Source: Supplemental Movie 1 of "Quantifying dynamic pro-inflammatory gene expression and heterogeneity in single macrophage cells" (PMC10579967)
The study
The authors put fluorescent reporters into the endogenous loci of three known interferon-gamma (IFNγ) target genes in one RAW 264.7 mouse macrophage-like line, image live cells for many hours in 24-well plates or a microfluidic device, and follow each gene in single cells under different IFNγ doses and durations.

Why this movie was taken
It is the sample movie of cells given 10 ng/ml IFNγ. It is a single panel: phase contrast (grey) overlaid with fluorescence. The four fluorophores are a constitutive nuclear marker (NLS-iRFP), IRF1 fused to SYFP2, and nuclear-localised mCerulean (CXCL10 reporter) and mCherry (CXCL9 reporter). The display colours are not stated; the nuclear marker is probably red, mCerulean probably cyan, and the others probably yellow and magenta. Phase and iRFP were taken every 10 min, reporters every 60 min, 20× objective. The clock reads h:min from the start of imaging (00:00 to 33:10); IFNγ is probably added about 2 h in and then kept on. Probably a plate experiment. Scale bar 50 µm.

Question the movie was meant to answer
When, and in which cells, does each reporter signal change after IFNγ is added?

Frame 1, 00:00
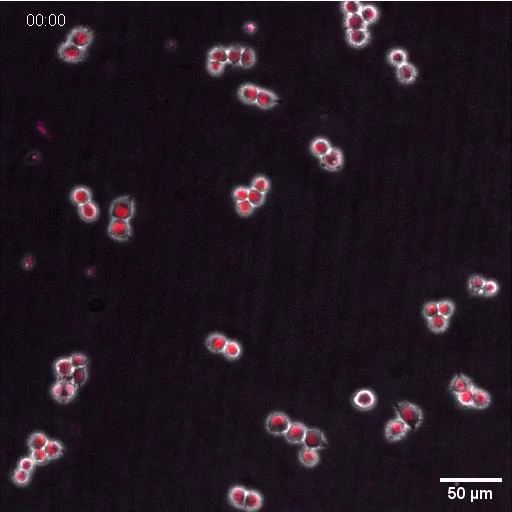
These are macrophage-like cells waiting for a cytokine that normally comes from T cells and NK cells. In work on other macrophages, IFNγ binding to its receptor activates JAK1 and JAK2, which phosphorylate STAT1. STAT1 dimers enter the nucleus and switch on genes including *Irf1*. IRF1 is itself a transcription factor and helps STAT1 drive later targets such as CXCL9 and CXCL10, the chemokines that recruit CXCR3-bearing T cells. Here SYFP2 follows the IRF1 protein itself, whereas nuclear mCerulean and mCherry report expression of the CXCL10 and CXCL9 loci, with a lag for translation and fluorophore maturation. The experiment asks when each gene responds in each cell, and how uniformly.

The cells are now at their resting baseline, probably about 2 h before IFNγ. Their nuclei show essentially only the constitutive NLS-iRFP marker, with no clear IRF1, CXCL10 or CXCL9 signal, although low basal expression could be hidden in this overlay. iRFP already varies between cells, so its brightness says nothing about the response. Most cells are compact and sit in groups of two to five, probably recent siblings from a dividing population. One isolated, very round, phase-bright cell with weak iRFP may be mitotic or loosely attached.

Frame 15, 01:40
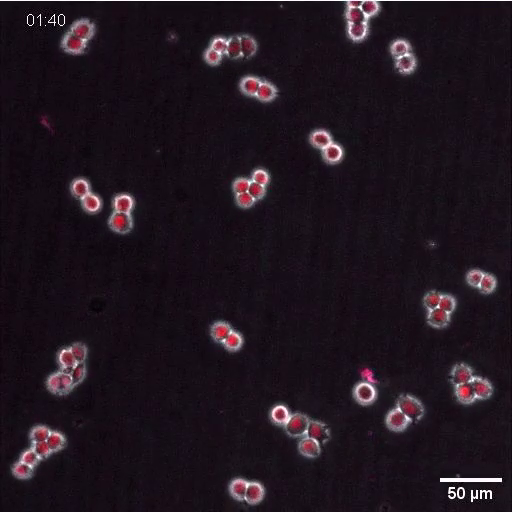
The IFNγ pathway still looks unengaged, as expected if the cytokine arrives near 2 h: nuclei remain dominated by NLS-iRFP, with no IRF1, CXCL10 or CXCL9 signal in any cell. Reporters are imaged hourly, so this rests on the 00:00 and 01:00 images, but it suggests that imaging and handling alone do not noticeably induce these genes. The bright material that appears by 01:00 beside the isolated round cell is irregular and extranuclear, probably autofluorescent debris rather than CXCL9 reporter.

The cells are nevertheless active. Several give up their spread shape: one member of a pair on the left at 01:00, the end cell of the four-cell chain at 01:10, and the lower cell of the pair beside the isolated cell at 01:30. In that last cell iRFP falls by about 40% as it rounds and becomes even, as an NLS marker does when the nuclear envelope breaks down, which favours mitotic entry over simple detachment. Yet no division is completed in 100 min: the number of nuclei stays near 55, and the isolated cell and two rounded pairs remain spherical. Mitosis may be delayed in these cells, perhaps by handling or light, although poor attachment remains possible.

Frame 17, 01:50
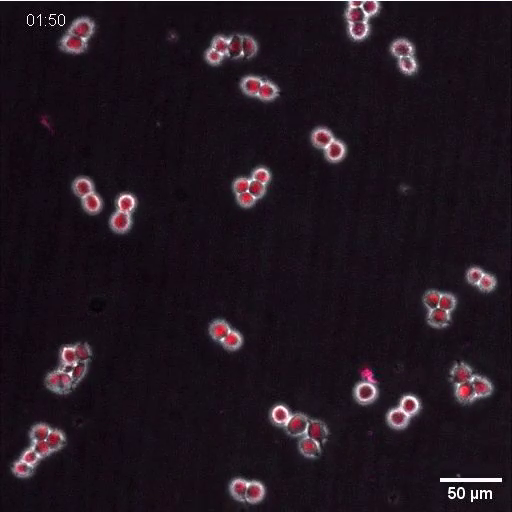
One macrophage abruptly gives up its spread shape. In the pair beside the isolated round cell, the broad, ruffled member contracts within 10 min into a small, smooth, phase-bright sphere, still touching its partner, which has been round since 01:30. Retraction this fast probably reflects actomyosin contraction with loss of substrate adhesion. The likeliest reason is entry into mitosis: iRFP fills the shrunken cell as a dim, even disc, like that of its partner and of the other round cells, rather than standing out as a bright nucleus. A reversible adhesion change remains possible; division or respreading would decide. Neighbouring groups keep their ruffled edges, so this is a local event rather than a population-wide response, and it precedes the probable IFNγ addition.

No nucleus gains a reporter signal, but reporters are imaged only hourly, so this frame adds no new reporter measurement.

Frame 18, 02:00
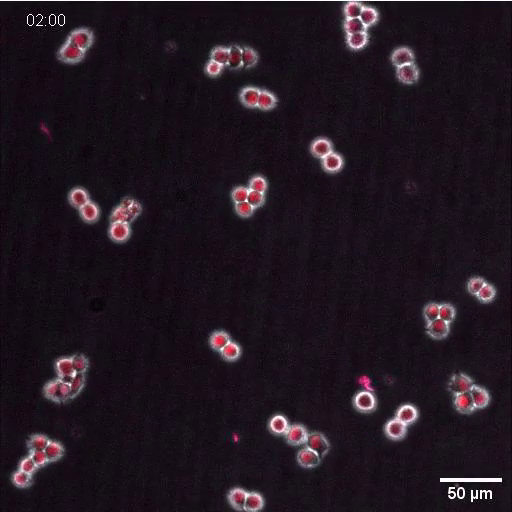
One macrophage breaks apart, probably by apoptosis. Of the two adjacent pairs on the left, the upper cell of the right-hand pair was smooth and round at 01:50. It is now a lobed, blebbing mass with patchy iRFP, while its partner stays intact and round. In apoptosis, caspase-cleaved ROCK1 drives actomyosin contraction that produces blebs (PMC11139034), and the nucleus fragments. A blebbing mitosis is less likely but possible; two tidy daughters would show it. If IFNγ arrives around now, this is too soon to be its effect, so it is probably sporadic death.

The pair that rounded at 01:50 and the isolated cell remain round, so neither has yet divided or respread. All groups move together by roughly 8 µm, which indicates plate or stage displacement, perhaps during cytokine addition, rather than migration.

This is a new hourly reporter image, and no intact nucleus gains IRF1, CXCL10 or CXCL9 signal, extending the baseline to about the time of stimulation.

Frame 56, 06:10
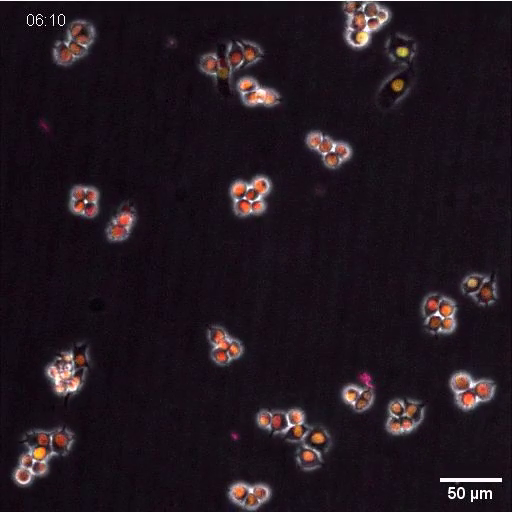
The macrophages are now responding to IFNγ: nuclei that were NLS-iRFP only in the 03:00 reporter image carry IRF1-SYFP2 by 04:00 in nearly half of cells, roughly 2 h after probable addition, and in most by 06:00. This order fits *Irf1* as a direct STAT1 target, with time for translation and SYFP2 maturation. No CXCL9 or CXCL10 signal is clearly separable yet.

A burst of division comes first. Nuclei number 55 to 58 until 02:40, then about 68 by 03:20, as cells that had stayed round for up to 3 h bleb briefly and split: the isolated cell, the pair beside it, the left-hand pair (now a foursome) and others. This looks like release from a mitotic delay, perhaps prompted by handling near 02:00. Nearly all cells still lacking IRF1 at 04:00 are these daughters, which gain it at 05:00 to 06:00. Mitotic silencing of transcription probably delayed them.

The cell that broke up at 02:00 blebs for almost 2 h without dividing and leaves phase-bright fragments, which supports apoptosis; its partner divides at 03:00.

Some cells also flatten, most strikingly the upper-right pair from 04:40, probably reflecting IFNγ-driven adhesion and cytoskeletal change. Its strong IRF1 appearance is partly due to weak iRFP.

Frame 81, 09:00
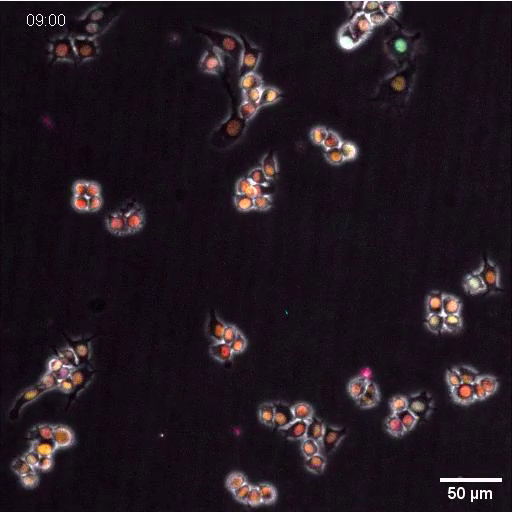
The IFNγ programme now reaches *Cxcl10*, about 5 h after probable addition and after IRF1, but only in a few cells. In the flat upper-right pair, one nucleus shifts from IRF1-dominated at 06:00 to clear mCerulean at 07:00, strengthening to 09:00, while its IRF1-positive partner shows none. The lowest cell of the top-right cluster, the left cell of the right-edge pair and the lower two cells of the right-hand foursome follow by about 08:00. Visible IRF1 is therefore not sufficient at this stage; promoter accessibility, co-factors or bursting probably set each cell's delay. Pinkish nuclei in two lower groups may be early CXCL9, but iRFP makes this uncertain.

IRF1 itself reaches its widest and strongest level at 07:00 to 08:00, when more than four fifths of nuclei carry it. The late left-hand foursome has now caught up with the central group, so division delayed its response without blocking it.

Division continues: the central five-cell group gains members. Other macrophages polarise, and one elongated cell moves roughly 45 µm. In moving cells IRF1 lies beside the iRFP nucleus because the hourly reporter image is held over, so onsets are good only to the hour.

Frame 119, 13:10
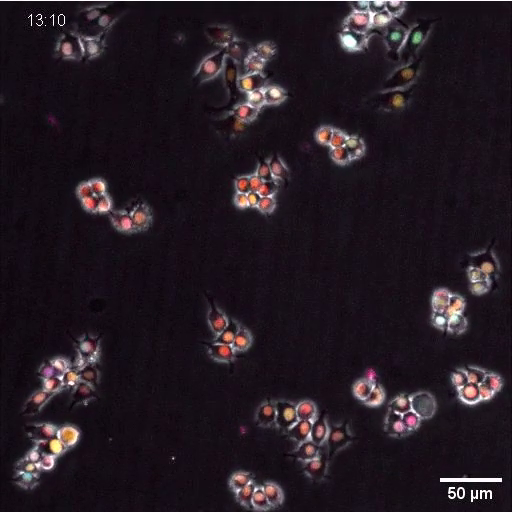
Expression of the chemokine genes now spreads while the first IRF1 wave declines. IRF1 signal above baseline falls by roughly 40% across nuclei between 08:00 and 12:00, and nearly to the iRFP level in the central group. IRF1 has a short half-life (PMC10201418) and SOCS1 restrains JAK-STAT signalling (PMC5114302), so turnover and feedback probably contribute, although rising CXCL9 could hide some IRF1 in this overlay.

CXCL10 state follows lineage. Both cells of the flat upper-right pair divide by about 11:00: the CXCL10-positive cell leaves two mCerulean-positive daughters, and its IRF1-positive partner leaves two without clear mCerulean. Inherited reporter protein alone could make the sisters match, but the positive daughters, dim at 11:00, brighten again by 12:00 to 13:00, suggesting continued expression and perhaps a heritable promoter state.

CXCL9 is now more convincing: two sibling-like cells in the group below the right-hand foursome strengthen in mCherry, and so does one in the lower-left group. Other cells gain mCerulean, including one in the lowest left group, while the left-hand foursome still shows neither reporter clearly.

Beside the CXCL9-positive cells, one mCerulean-positive cell has become large and round with dispersed nuclear signal: mitosis after envelope breakdown, or lytic swelling.

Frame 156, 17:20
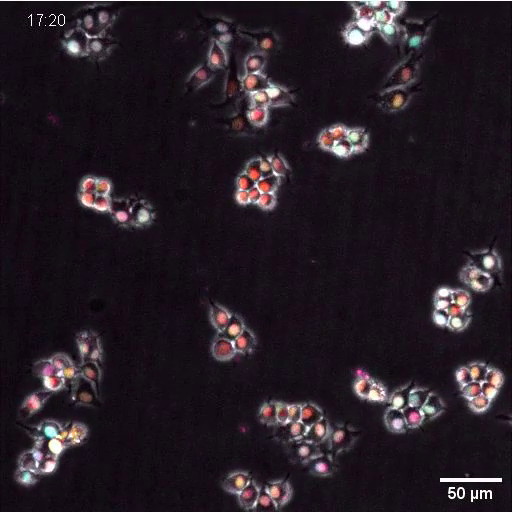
CXCL10 expression is now reaching more macrophages, about 11 to 15 h after probable IFNγ addition, while others still hold back. In the right-hand foursome, now about six cells, four nuclei are pale with mCerulean by 15:00, yet two neighbours remain without clear mCerulean. The spread cell at the right edge follows at 15:00 to 16:00, and one in the lowest left group turns mCerulean-rich between 13:00 and 15:00. The central group and left-hand foursome still show little of either chemokine reporter, so shared cytokine does not synchronise these genes.

The CXCL10 and CXCL9 loci also appear separable: beside the left-hand foursome, one cell of a pair becomes mCerulean-rich while its partner leans toward mCherry.

The large round cell becomes two cells by 13:50, and both daughters carry mCerulean at 14:00, which settles mitosis over lytic swelling. Among the flat cells, the mCerulean-negative sisters stay negative, but the upper loses its IRF1 signal by 15:00, so IRF1 levels can diverge after division.

Death also appears. One daughter of the once isolated cell collapses into blebs at 17:00, and an IRF1-rich round cell in the lowest left group fragments from 16:10; neither shows a chemokine reporter.

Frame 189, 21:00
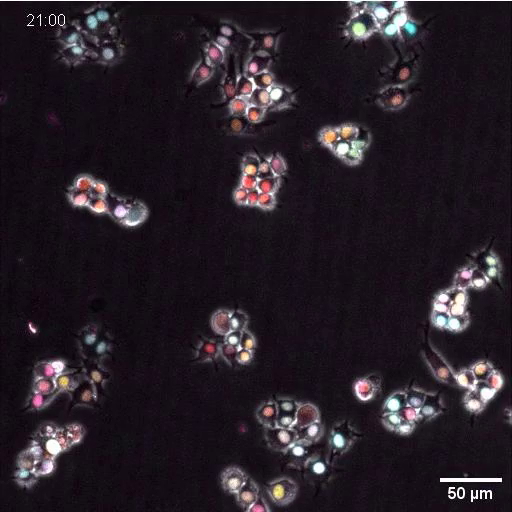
CXCL10 expression is now broadening as late-responding macrophages switch on, 15 to 19 h after probable IFNγ addition. Beside the lower central cluster, one cell turns from IRF1/iRFP-dominated at 17:00 to clear mCerulean by 19:00. Its neighbour, rich in mCherry at 17:20, gains mCerulean by 19:00. The separation of CXCL9 and CXCL10 noted earlier may therefore be partly timing: cells can start the loci in either order rather than choosing one. The two holdouts in the right-hand foursome also pale, suggesting a delay rather than permanent refusal. The central eight-cell group and left-hand foursome still lag, so neither prolonged cytokine nor visible IRF1 is enough.

Responders also die. In the lowest left group an mCerulean-rich cell blebs at 20:00 and has lost its reporter by 21:00, beside the IRF1-rich fragments. The collapsed daughter of the isolated cell is only debris by 19:00.

Division continues: an mCerulean-positive upper-left cell rounds by 19:10 and leaves apparently positive daughters. Other large round cells with dispersed nuclear signal are probably in mitosis at 21:00.

In both flat mCerulean-negative sisters IRF1 is now weak, whereas in the lowest cluster one cell's IRF1 climbs afresh from 19:00. One cell in the right-hand cluster polarises from 18:50, extending a long process before its nucleus follows by about 28 µm.

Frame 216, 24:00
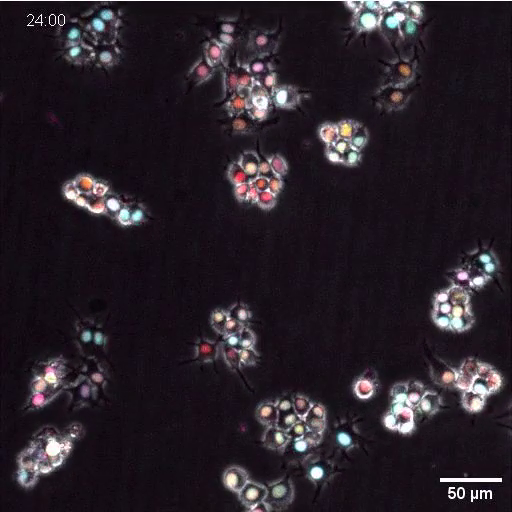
CXCL10 reporter expression is now deepening in macrophages that already express it, while recruitment of new cells continues slowly, 19 to 22 h after probable IFNγ addition. The upper-left group and the spread pair above the right-hand cluster show stronger mCerulean, consistent with synthesis outpacing dilution by growth. In the lowest cluster, the single IRF1-rich cell shifts toward mCerulean from 22:00 to 24:00 as its IRF1 and iRFP both fall, another late responder. The central group, still enlarging, remains dominated by iRFP and IRF1. The left-hand foursome stays so until one member divides near 23:30; its daughters look pale at 24:00, perhaps early mCerulean.

The large round cells suspected of mitosis at 21:00 have divided by about 22:00. The one beside the left-hand foursome leaves two mCerulean-positive daughters that brighten by 24:00; those in the two lower central clusters leave daughters without clear mCerulean. This extends the matching between sisters, with inherited protein and renewed synthesis both probably contributing.

In the upper flat sister IRF1 returns by 24:00, after about 9 h of low signal and still without mCerulean. The polarised cell shortens its process and its nucleus hardly advances further.

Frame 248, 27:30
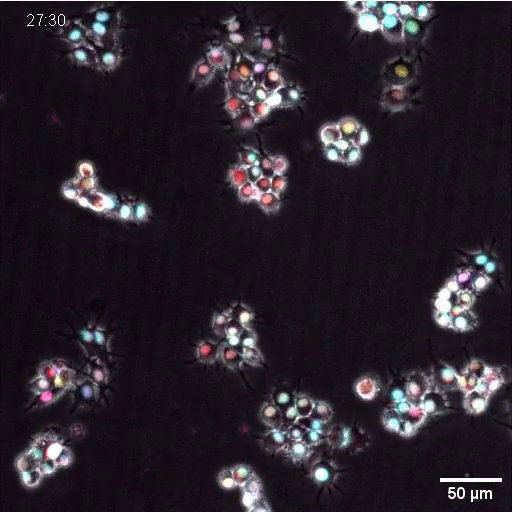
The CXCL10 response is now breaking through in lagging macrophages, about 22 to 25 h after probable IFNγ addition. Two adjacent upper cells of the central group shift from IRF1/iRFP-dominated toward mCerulean between 26:00 and 27:00, while their neighbours remain iRFP- and IRF1-rich. Several cells in the lower central cluster also gain mCerulean, as does the polarised cell's nucleus. In the left-hand foursome's group, now merged with its positive neighbours, some nuclei turn pale, probably with mCerulean, while others stay IRF1- and iRFP-rich. Sustained cytokine thus keeps recruiting cells, and the long silence probably reflects slow, cell-specific promoter activation rather than refusal.

Switching on does not ensure survival. The late responder in the lowest cluster blebs at 24:10, shrinks and is mostly debris by 26:00, without dividing; its cause of death is not visible.

In the flat mCerulean-negative sisters, the upper cell's renewed IRF1 signal keeps climbing to 27:00, whereas the lower stays weaker. IRF1 therefore recovers in one sister without visible CXCL10.

Beside the lower central cluster, an mCerulean-positive spread cell rounds by 27:00 with dispersed signal, then elongates by 27:30 with iRFP on its outer side. This is probably mitosis; the mCerulean, held over from 27:00, cannot yet show what its daughters inherit.

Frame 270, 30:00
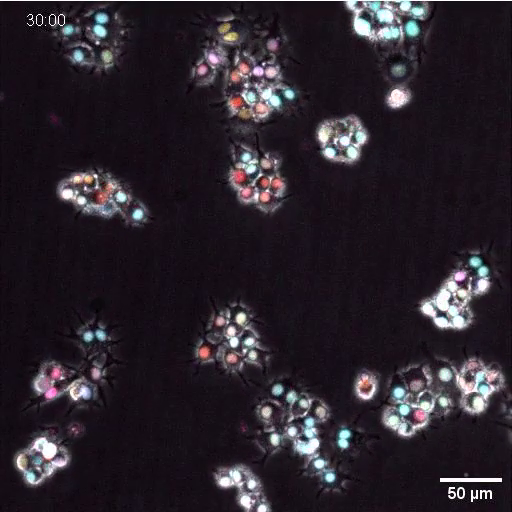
CXCL10-expressing macrophages keep dividing and pass the reporter to their daughters, about 25 to 28 h after probable IFNγ addition. Beside the lower central cluster, the suspected mitotic cell is two nuclei by 28:00, both still mCerulean-rich at 30:00, confirming division. The single bright cell below it swells by 28:20 and also leaves two positive daughters. In the right-hand cluster, another large round cell divides into daughters with paler signal, perhaps because reporter is shared and diluted. At the edge of the lower central cluster, by contrast, an mCerulean-positive cell contracts and blebs from 27:40 and is still a bright, lumpy mass at 30:00, so it is probably dying.

Late recruitment continues: the upper cell of the flat, long-negative sisters shifts from IRF1-dominated to a mixed signal with mCerulean by 29:00. Its lineage's silence therefore looks delayed rather than permanent. Its sister suddenly rounds up at 29:50, with patchy iRFP by 30:00, either entering mitosis or dying. The right edge of the upper central group also gains mCerulean, whereas most of the group below remains iRFP- and IRF1-rich.

Two cells atop the upper group gain IRF1 between the 29:00 and 30:00 images without dimming overall, so this is probably a fresh pulse of IRF1 in a sister pair.

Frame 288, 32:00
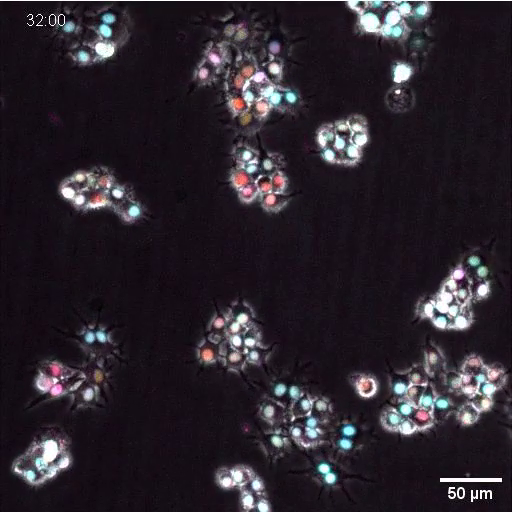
Death and division now separate among cells that rounded up, about 28 to 30 h after probable IFNγ addition. The flat sister left unresolved at 30:00 dies rather than divides: by 30:40 to 31:00 it is a swollen, phase-dark ghost without nuclear iRFP, consistent with membrane rupture and loss of soluble contents. Its mCerulean-positive sister blebs at 30:10 and stays small and intensely bright to 32:00. Shrinkage probably concentrates the reporter, so that brightness is weak evidence of further *Cxcl10* expression, and this cell may be dying too. The lumpy cell in the lower central cluster loses its bright mCerulean by 31:00. In the upper-left group, a cell whose IRF1 had been rising blebs at 31:40 and contracts to a bright mass. The cause, IFNγ or otherwise, is not visible.

In the right-hand cluster, a large round cell has two nuclei by 30:40. Two neighbours round by 31:00 and divide, one daughter elongating quickly by 31:40. Their daughters look only weakly mCerulean-positive at 32:00, as dilution would predict.

The two IRF1-dominated cells in the upper central group dim by 32:00, so that pulse lasts only about 2 h.

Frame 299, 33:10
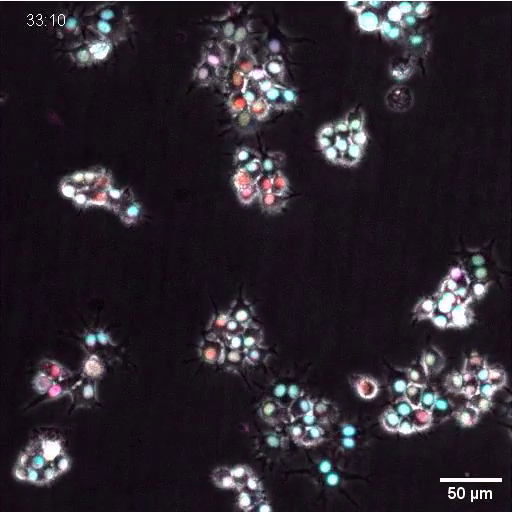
Cell loss and division now proceed side by side, about 30 to 31 h after probable IFNγ addition. The contracted mCerulean-positive sister from the flat lineage dies like its partner: still compact and bright at 32:40, it is a faint, granular ghost by 33:00. Sudden loss of mCerulean together with iRFP fits membrane rupture, so its intense final signal was probably concentrated reporter rather than stronger expression. The contracted upper-left cell turns coarsely granular and does not divide, so it is probably dying too.

Other cells are changing state. The IRF1-rich cell on the right of the lower-left group blebs at 32:50 and is a granular sphere by 33:00, and an iRFP-rich cell in the central group becomes coarsely blebbed from about 32:40. Either could be dividing or dying; the movie ends before deciding.

Below the top-right cluster, an mCerulean-positive flat cell is in mitosis, its signal spread and faint from 32:00 and concentrated again by 33:00, so the new bright nucleus is an inherited signal rather than late induction. Several central nuclei remain iRFP-dominated. Sustained IFNγ has therefore broadened the CXCL10 response without making it uniform.

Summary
IFNγ, acting through JAK-STAT1, is known to induce IRF1, which helps STAT1 drive CXCL9 and CXCL10. Nuclei show only NLS-iRFP without clear reporter signal through 03:00, about 1 h after probable addition. IRF1-SYFP2 appears in nearly half of cells by 04:00; most that lag have just come out of a burst of division at 02:40 to 03:20 and catch up by about 06:00 to 08:00. IRF1 peaks at 07:00 to 08:00, then falls by 12:00 although cytokine is probably still present, with later pulses in single cells. CXCL10 reporter appears in a few cells from 07:00 and possible CXCL9 by 09:00, firmer by 13:10. CXCL10 then spreads cell by cell, and its state is often shared by sisters. By 33:10 about two thirds of nuclei are mCerulean-dominated, some remain iRFP/IRF1-dominated, and strongly mCherry-rich nuclei are a minority. Shared cytokine therefore yields a graded, asynchronous response, probably set by each cell's promoter and signalling state. Meanwhile the macrophages divide repeatedly, spread and extend spiky processes, and scattered cells die: one at 02:00, several from 17:00 to 26:00, and more after 27:40, including two flat sisters.

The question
Partly answered. IRF1 comes first, within about 2 h of probable addition and in most nuclei by 06:00 (baseline 03:00; 04:00 and 06:00), and its first wave is brief. CXCL10 follows after about 5 h in single cells (07:00), spreads by 17:20, and outshines iRFP in about an eighth of nuclei at 20:00, over half at 28:00 and two thirds at 33:00, without becoming universal. Late responders include cells in the central and lower central groups, and probably the left-hand foursome from about 24:00; one daughter of the once isolated cell never clearly responds with a chemokine reporter. CXCL9 begins tentatively at 09:00 to 10:00 and is clear by 12:00 to 13:00, most strongly below the right-hand foursome and in the lower-left group; mCerulean can hide it elsewhere. Onsets are good only to the hour at best, four overlaid signals limit quantification, and without an untreated control the changes cannot be firmly assigned to IFNγ.

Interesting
1. CXCL10 state follows lineage: the flat cells divide into a positive pair and a clear-mCerulean-negative pair by 11:00, and later divisions also leave matched sisters. In mouse stem cells, sisters share transcriptional activity (PMC6418128). This could mean heritable promoter or signalling state, but inherited reporter protein contributes. The match is not absolute: the two flat founders, neighbours and perhaps siblings, differed, and one negative sister switched on at 29:00. Moderately sure. Test with lineage tracking, a destabilised reporter and nascent *Cxcl10* RNA imaging.

2. Division near IFNγ arrival delays IRF1: nearly all nuclei without it at 04:00 belong to cells that divided at 02:40 to 03:20, and they gain it at 05:00 to 06:00. Mitotic transcriptional silencing or altered signalling could explain this. Moderately sure of the delay, unsure of the cause; the round cells also seemed held in mitosis beforehand. Test by synchronising cells and measuring STAT1 phosphorylation and IRF1 after mitosis.

3. A second rise of IRF1 comes before some deaths. IRF1 climbs again in the upper flat sister (24:00 to 27:00), a lowest-cluster cell (19:00 to 21:00) and an upper-left cell (27:00 to 31:00); the first two then show mCerulean, and the three bleb at 30:10, 24:10 and 31:40. IRF1 promotes inflammatory death in mouse macrophages given other triggers (PMC10494469), but stress could raise IRF1 instead, and two upper central cells pulse at 30:00 and survive. Low confidence. Test with IRF1 knockout, untreated controls, death dyes and caspase inhibitors.

